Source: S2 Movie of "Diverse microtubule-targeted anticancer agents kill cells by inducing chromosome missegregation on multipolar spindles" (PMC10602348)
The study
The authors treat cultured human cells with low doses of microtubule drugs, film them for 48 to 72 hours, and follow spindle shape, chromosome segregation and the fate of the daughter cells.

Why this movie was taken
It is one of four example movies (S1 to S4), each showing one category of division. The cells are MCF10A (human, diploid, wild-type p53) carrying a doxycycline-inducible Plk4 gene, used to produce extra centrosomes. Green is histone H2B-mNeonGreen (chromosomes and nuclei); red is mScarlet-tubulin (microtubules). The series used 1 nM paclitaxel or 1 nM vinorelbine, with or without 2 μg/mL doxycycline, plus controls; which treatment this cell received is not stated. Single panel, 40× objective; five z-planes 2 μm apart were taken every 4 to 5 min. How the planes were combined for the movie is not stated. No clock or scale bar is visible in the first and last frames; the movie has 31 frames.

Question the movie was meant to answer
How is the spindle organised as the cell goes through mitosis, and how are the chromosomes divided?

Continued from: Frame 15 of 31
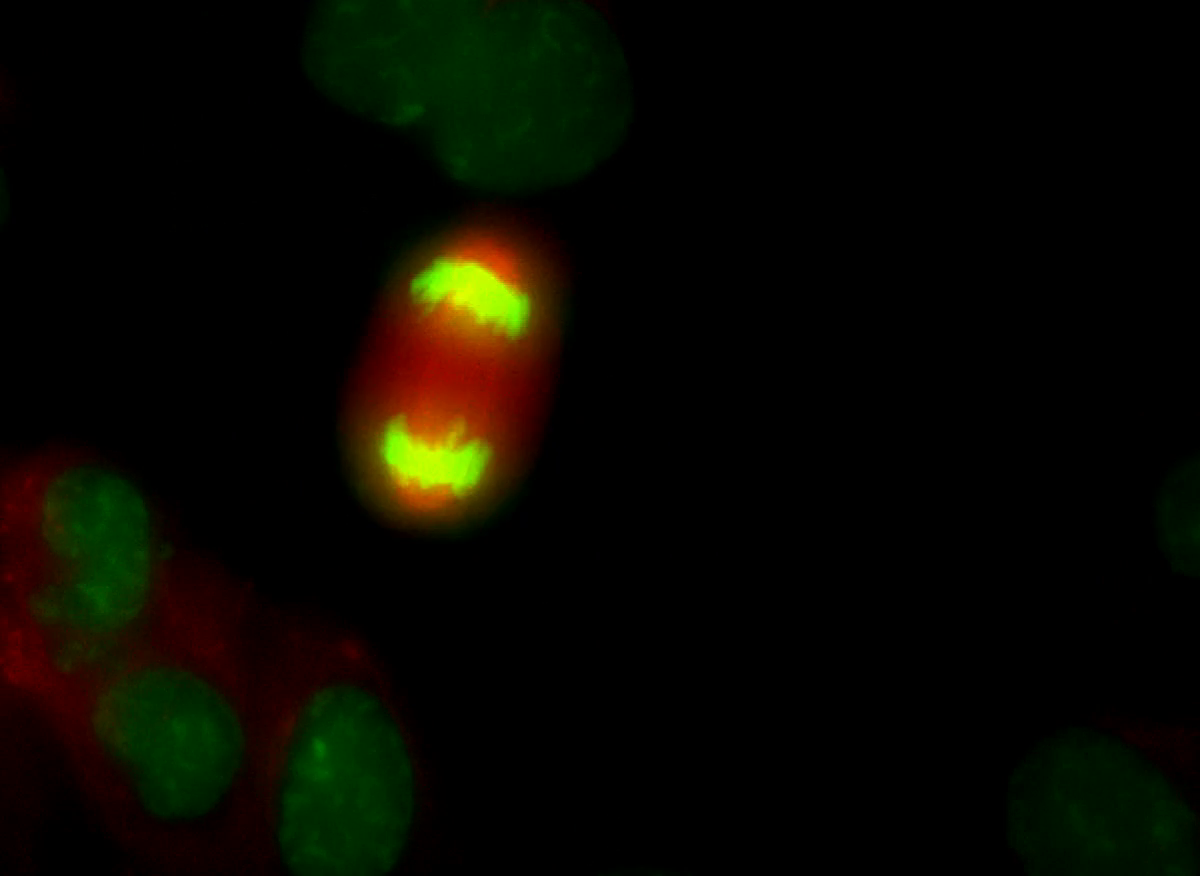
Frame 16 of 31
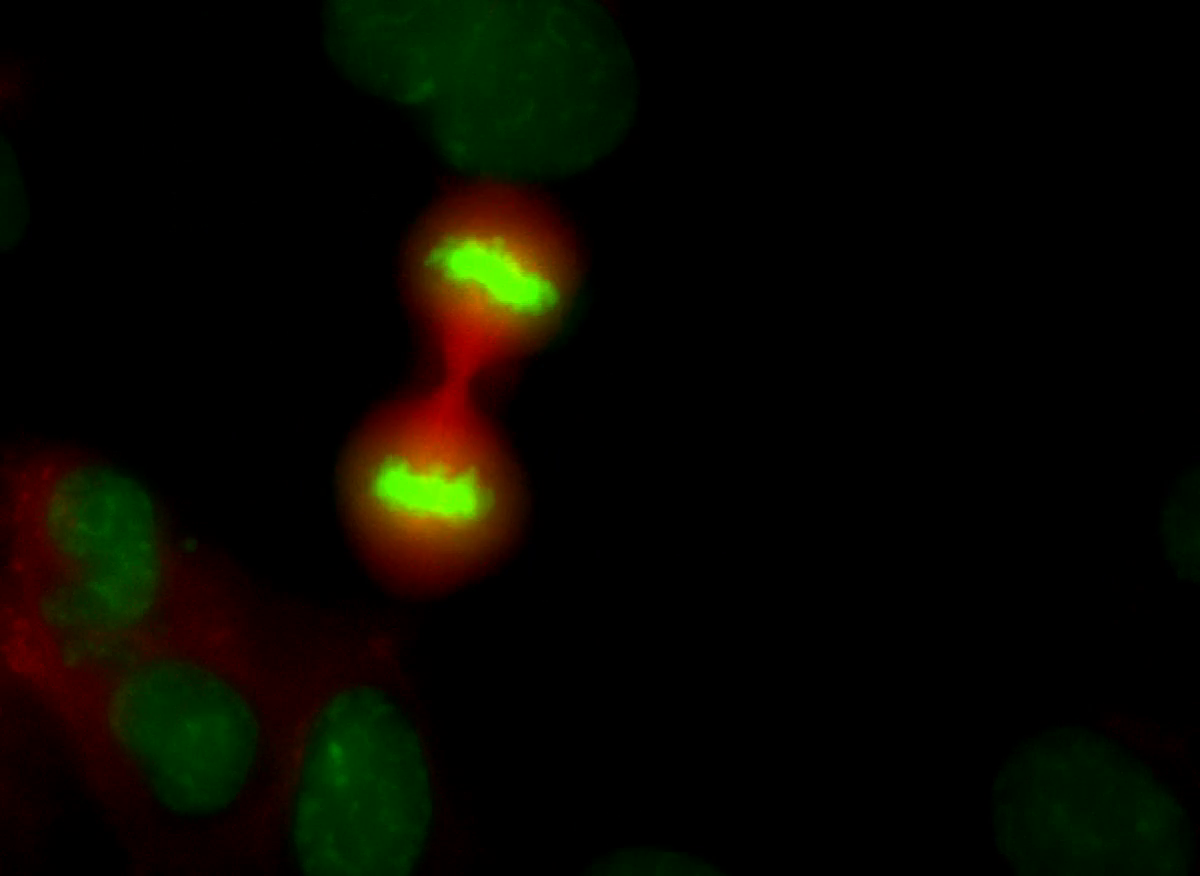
The central cell has moved from anaphase into cytokinesis, cutting itself in two with a single furrow. In one 4 to 5 minute interval its waist narrows from almost no indentation to a thin neck, and midzone tubulin is squeezed into an hourglass-shaped bundle. In other animal cells, centralspindlin and Ect2 activate RhoA at the equator to build the actomyosin ring; that probably applies here. The lower-left cell furrowed into three, so the single furrow here fits poles that stayed clustered.

The chromosome masses move about a third farther apart and compact into flatter bars as trailing arms are drawn in. The polar tubulin caps fade, probably because kinetochore fibres have shortened and disassembled, leaving spindle elongation to supply much of the late separation. No H2B bridge or laggard crosses the neck, which supports broadly even segregation, though small copy-number errors would be invisible.

Among the earlier three daughters, a dim, uneven H2B cluster lies between the two lobed nuclei, where the left-behind bodies had been, and may be forming micronuclei. A separate tiny H2B speck that hugged the edge of one of these nuclei now stands clear of it. It already existed while the central cell was one cell, so it probably belongs to the three-way family, as a chromatin fragment or debris.

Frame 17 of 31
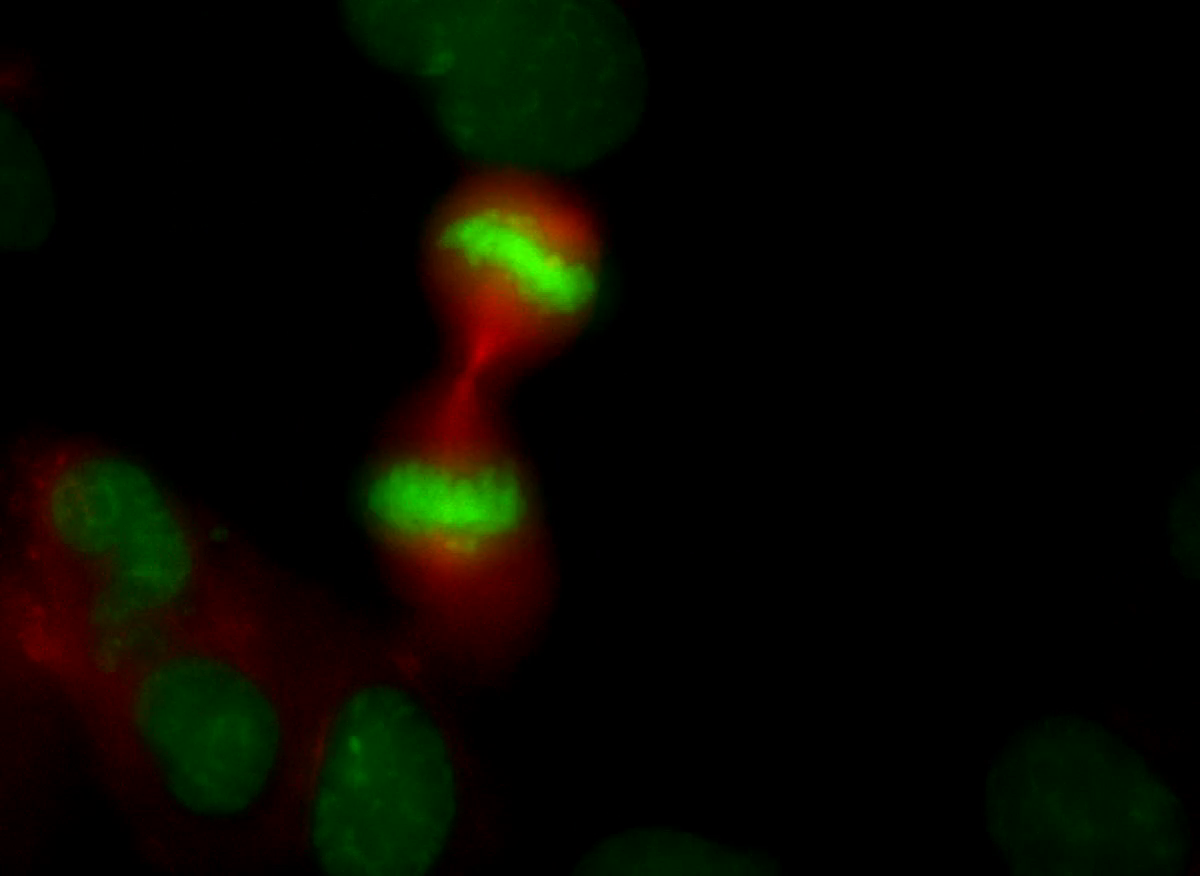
The dividing cell is passing from late anaphase into telophase as its furrow packs the midzone microtubules into a slender intercellular bridge. The hourglass bundle is now a thin tubulin strand pinched at its middle, where a midbody is probably forming. In other cells, PRC1 and centralspindlin hold these antiparallel microtubules together. The daughters remain joined, so this is not abscission.

The chromosome masses separate only about an eighth farther, roughly half the distance gained in the preceding interval, so spindle elongation is slowing. Both H2B bars broaden and dim, consistent with early decondensation as Cdk1 substrates are dephosphorylated, although tilt or defocus may contribute, especially in the lower daughter. That daughter also lengthens away from the neck, perhaps beginning to respread.

No H2B crosses the bridge, further supporting clean two-way separation. A faint H2B bump on the poleward side of the lower mass could be a chromosome drawn slightly ahead, or part of a tilted mass.

Among the earlier three daughters, the lobed nucleus, the dim H2B cluster beside it and the separate tiny speck persist.

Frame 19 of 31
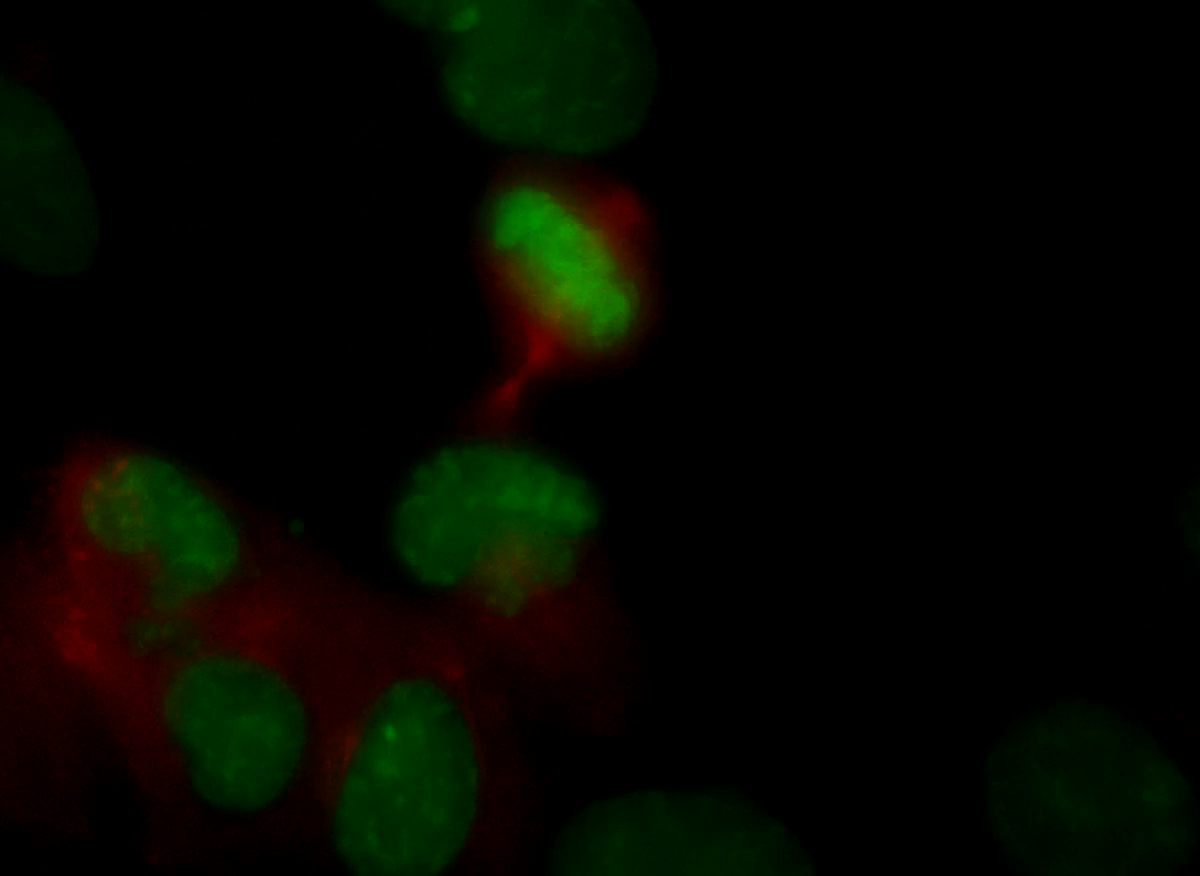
The two daughters are in telophase, rebuilding nuclei while still joined by the intercellular bridge. Their chromosome masses have essentially stopped separating, so spindle elongation is over, and the pinched tubulin bridge persists without H2B crossing it.

The lower daughter's chromatin changes most in the first 4 to 5 minutes, from a dense bar to a broad, dimmer, kidney-shaped nucleus, then smooths further. The upper daughter's chromatin thickens more slowly inside a still rounded cell. Because open bridges let daughters exchange cytoplasm, a large difference in mitotic exit seems unlikely; earlier flattening or tilting of the lower daughter probably explains much of it, alongside decondensation.

The lower nucleus curves around a weak tubulin focus, probably the old pole, where centrosomal microtubules can leave a dent as the envelope reseals. The poleward H2B bump persists beside this focus and seems continuous with the nucleus. It may be the edge of this curved mass or a chromosome held near the pole; a separate micronucleus is not evident.

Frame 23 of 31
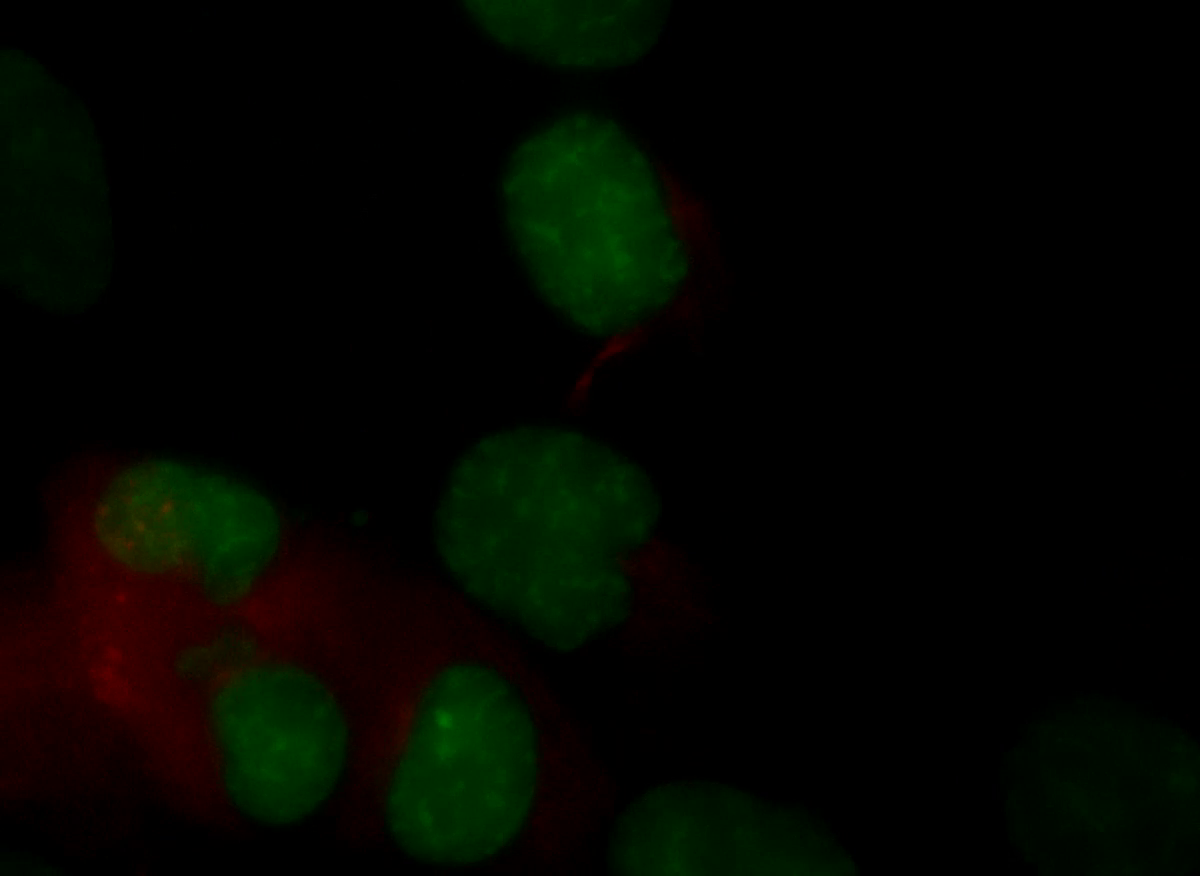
Both daughters now have interphase-like nuclei, so the two-way division ends with one main nucleus in each. The upper daughter changes most in the first 4 to 5 minutes, when its dense H2B bar opens into a broad, dimmer oval and the bright tubulin around it thins. This fits decondensation and nuclear import swelling the nucleus while the cell flattens. It reaches this stage about two frames after its sister, supporting a short lag in respreading; slower growth follows in both nuclei.

The lower nucleus rounds up but keeps a notch facing a tubulin focus, probably its centrosomal array. The earlier H2B bump now forms a lobe beside that notch, which argues against a separate chromosome. Neither daughter shows a micronucleus.

The intercellular bridge thins and then bends, probably as the daughters move and tension falls. Its lower end is too faint to judge abscission.

Among the three earlier daughters, the dim H2B cluster draws away from one lobed nucleus and comes to lie against its neighbour's. It stays compact as it moves, which makes micronuclei more likely than a part of either main nucleus. The nucleus it leaves keeps a small bud of its own.

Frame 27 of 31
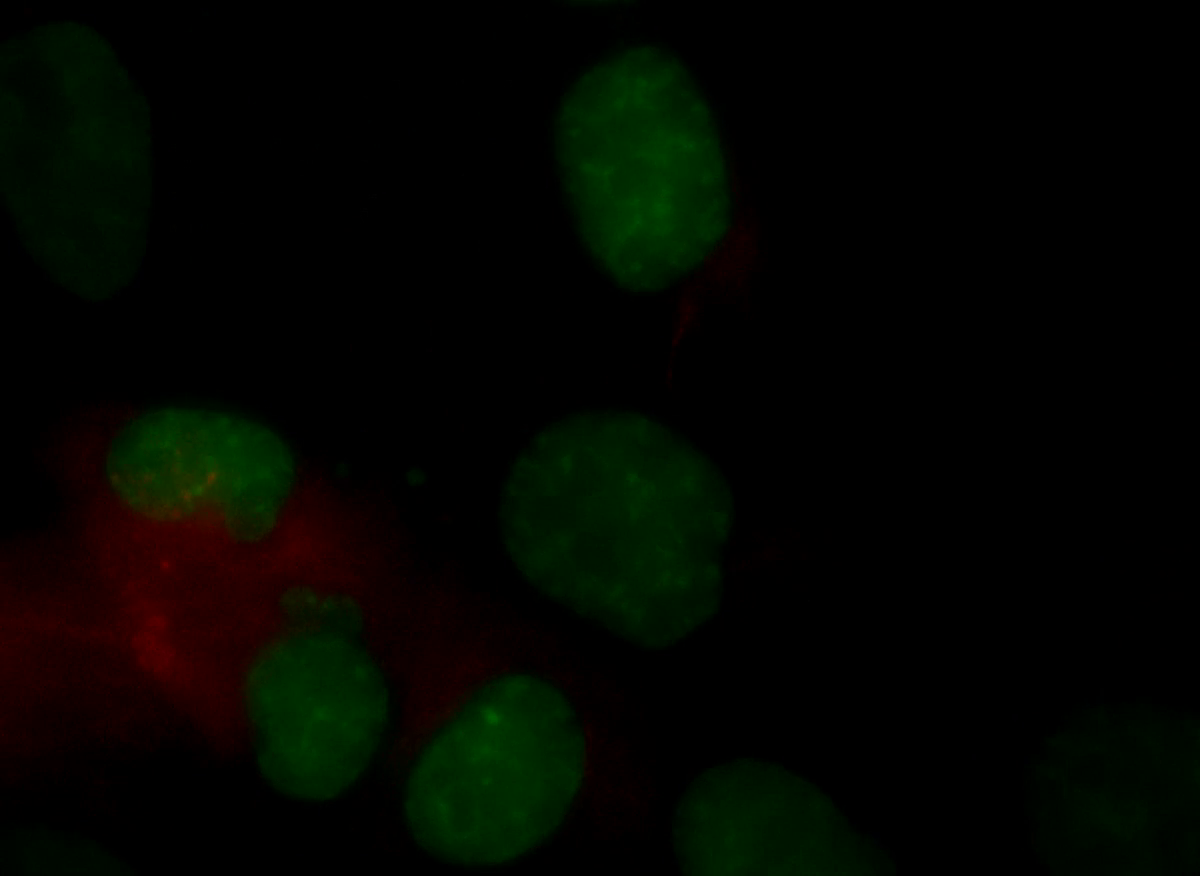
The two daughters are settling into early G1: their nuclei enlarge slightly and they move a little farther apart. The lower nucleus fills most of its notch over about 16 to 20 minutes, while the tubulin focus facing it fades. Probably the nucleus swells as imported protein enters and the centrosomal array loosens or shifts, removing the indentation. The former H2B bump has merged into the rounded outline, further evidence against a separate chromosome. Neither daughter shows a micronucleus.

The bridge remnant stays with the upper daughter as a thinner, fainter strand ending well short of its sister. This fits microtubule disassembly before or after abscission, but a thin membrane link could remain unseen.

The three-way division leaves a different outcome. The dim H2B cluster beside one nucleus now resolves into two small lobes pressed against it, probably micronuclei or nuclear buds. They probably descend from the chromosomes left near the junction, because dim H2B has stayed between these two nuclei ever since, although single bodies could not be followed throughout. In the neighbouring daughter, the formerly lobed nucleus is now one smoother body that keeps a small bud.

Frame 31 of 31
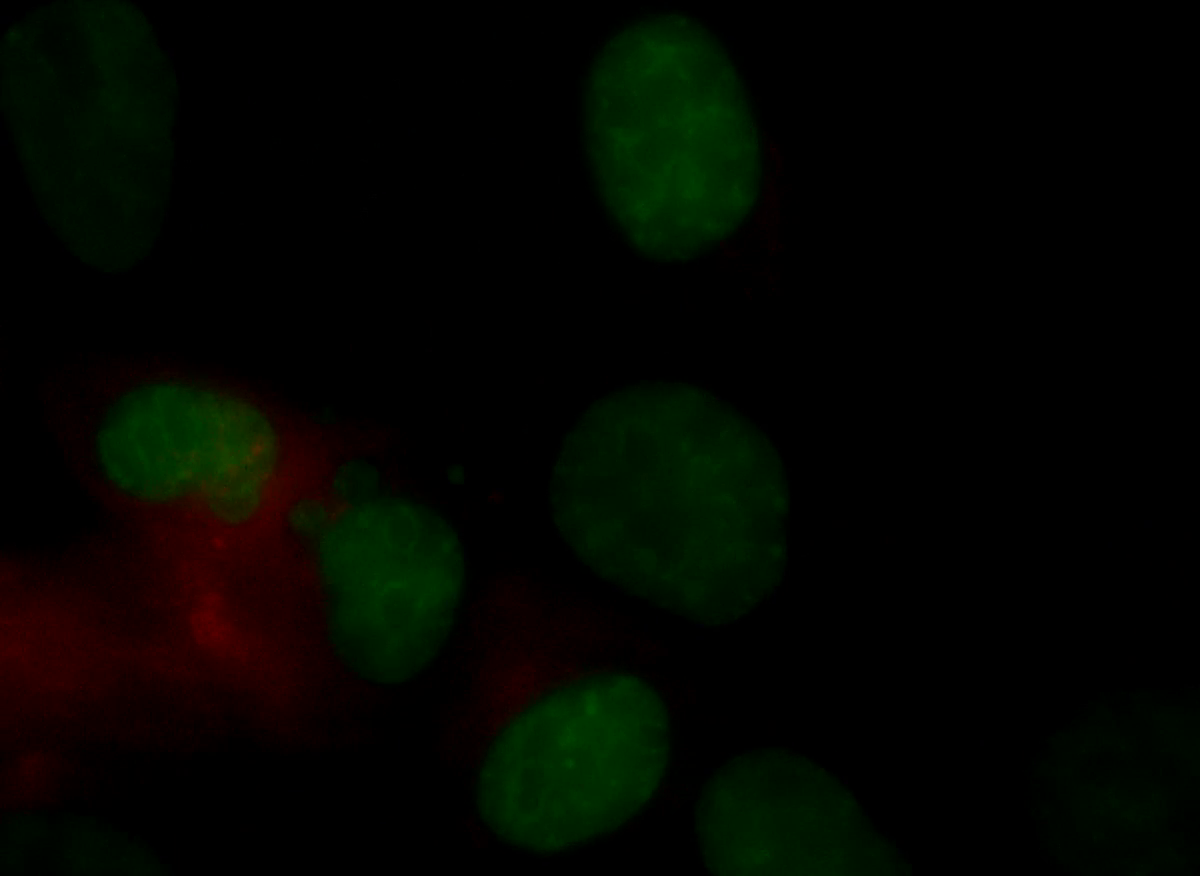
The two-way division has ended in two early-G1 cells, each with one main nucleus. The bridge remnant beside the upper daughter fades over about 12 to 16 minutes and is almost gone, fitting disassembly of its microtubules, although abscission itself cannot be seen. The lower nucleus is about 15% larger in area but dimmer than its sister, so it may be flatter rather than richer in chromatin. The tiny H2B speck between the lower daughter and the three-way family is the one that stood beside a three-way nucleus before the central cell furrowed. It is therefore not a chromosome lost in the two-way division; a chromatin fragment from the three-way division or debris is more likely.

In the three-way family, two small H2B bodies move apart into distinct round outlines as their nucleus travels toward a sister. This strengthens the case for micronuclei, though thin connections to the nucleus could remain. A small tubulin focus appears between them, probably part of the centrosomal array.

Thus pole clustering ended in two-way segregation, whereas the unclustered spindle scattered chromosomes. Equal chromosome number and later p53 arrest remain untested here.

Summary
The spindle's poles decide where sister chromatids go, and a cell can gather extra poles before cohesin is cut, probably with motors. Times run from frame 1, at 4 to 5 minutes per frame. The central cell condensed its chromatin around four tubulin foci by 8 to 10 minutes and was in prometaphase by 12 to 15. It made a four-pole spindle by 16 to 20 minutes, paired its poles by 24 to 30 and merged them into two working poles by about 36 to 45. Stray chromosomes joined the plate, and anaphase was under way at 56 to 70 minutes, roughly 45 to 55 minutes after probable envelope breakdown. One furrow followed within one interval, the daughters re-formed nuclei by 88 to 110 minutes, and the bridge faded by the end (120 to 150).

The lower-left neighbour, already multipolar at the start, never clustered its poles. It divided three ways at 16 to 20 minutes, leaving small H2B bodies beside its daughters' nuclei.

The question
The movie answers clearly for spindle organisation and partly for chromosome division. The central spindle was transiently multipolar (frames 3 to 8), then functionally bipolar (frames 10 to 14). It split its chromosomes into two similar-sized masses, with no visible laggard or bridge (frames 15 to 17), and each daughter kept one main nucleus (frames 23 to 31). The lower-left cell shows the alternative: a three-armed plate (frame 1) and three-way anaphase (frame 5). Clustering took time: the two-pole cell in the paper's S1 movie went from probable envelope breakdown to anaphase in about 4 frames, against 11 here, although this compares only two cells.

H2B cannot count chromosomes, so small errors remain possible. Tubulin cannot show whether the poles were true centrosomes, and the treatment is unstated, so neither Plk4 nor drug can be credited with the extra poles.

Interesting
1. Two neighbours with extra poles met different fates. The difference is clear, the cause a guess. MCF10A cells with extra centrosomes cluster them only about 40% of the time; holding them in metaphase for 4 hours did not help, whereas removing E-cadherin did, by raising cortical contractility (PMC5748979). Pole spacing or neighbour contact is thus a better guess than time before anaphase. Label centrin and E-cadherin, track pole distances, then change contractility or inhibit HSET and score clustering.

2. The three-way family carries lobed or budded nuclei and two small H2B bodies. Chromosomes left near the junction probably became these bodies: dim H2B stays between the same two nuclei throughout, though single bodies blur around frames 9 to 11. Photoconvert the H2B there, then stain lamin and centromeres. Filming p53 and p21 reporters would test whether these daughters arrest.

3. The central cell's daughters differed: the lower one respread about two frames earlier and ended with a larger, dimmer nucleus. Unequal chromatin is unlikely given similar anaphase masses, and the two-pole cell in S1 also has one daughter whose chromatin broadens first, so extra poles need not be the reason. Flattening or neighbour contact is a better guess. Integrate H2B through full z-stacks, count chromosomes by FISH, and compare isolated daughters on micropatterns.

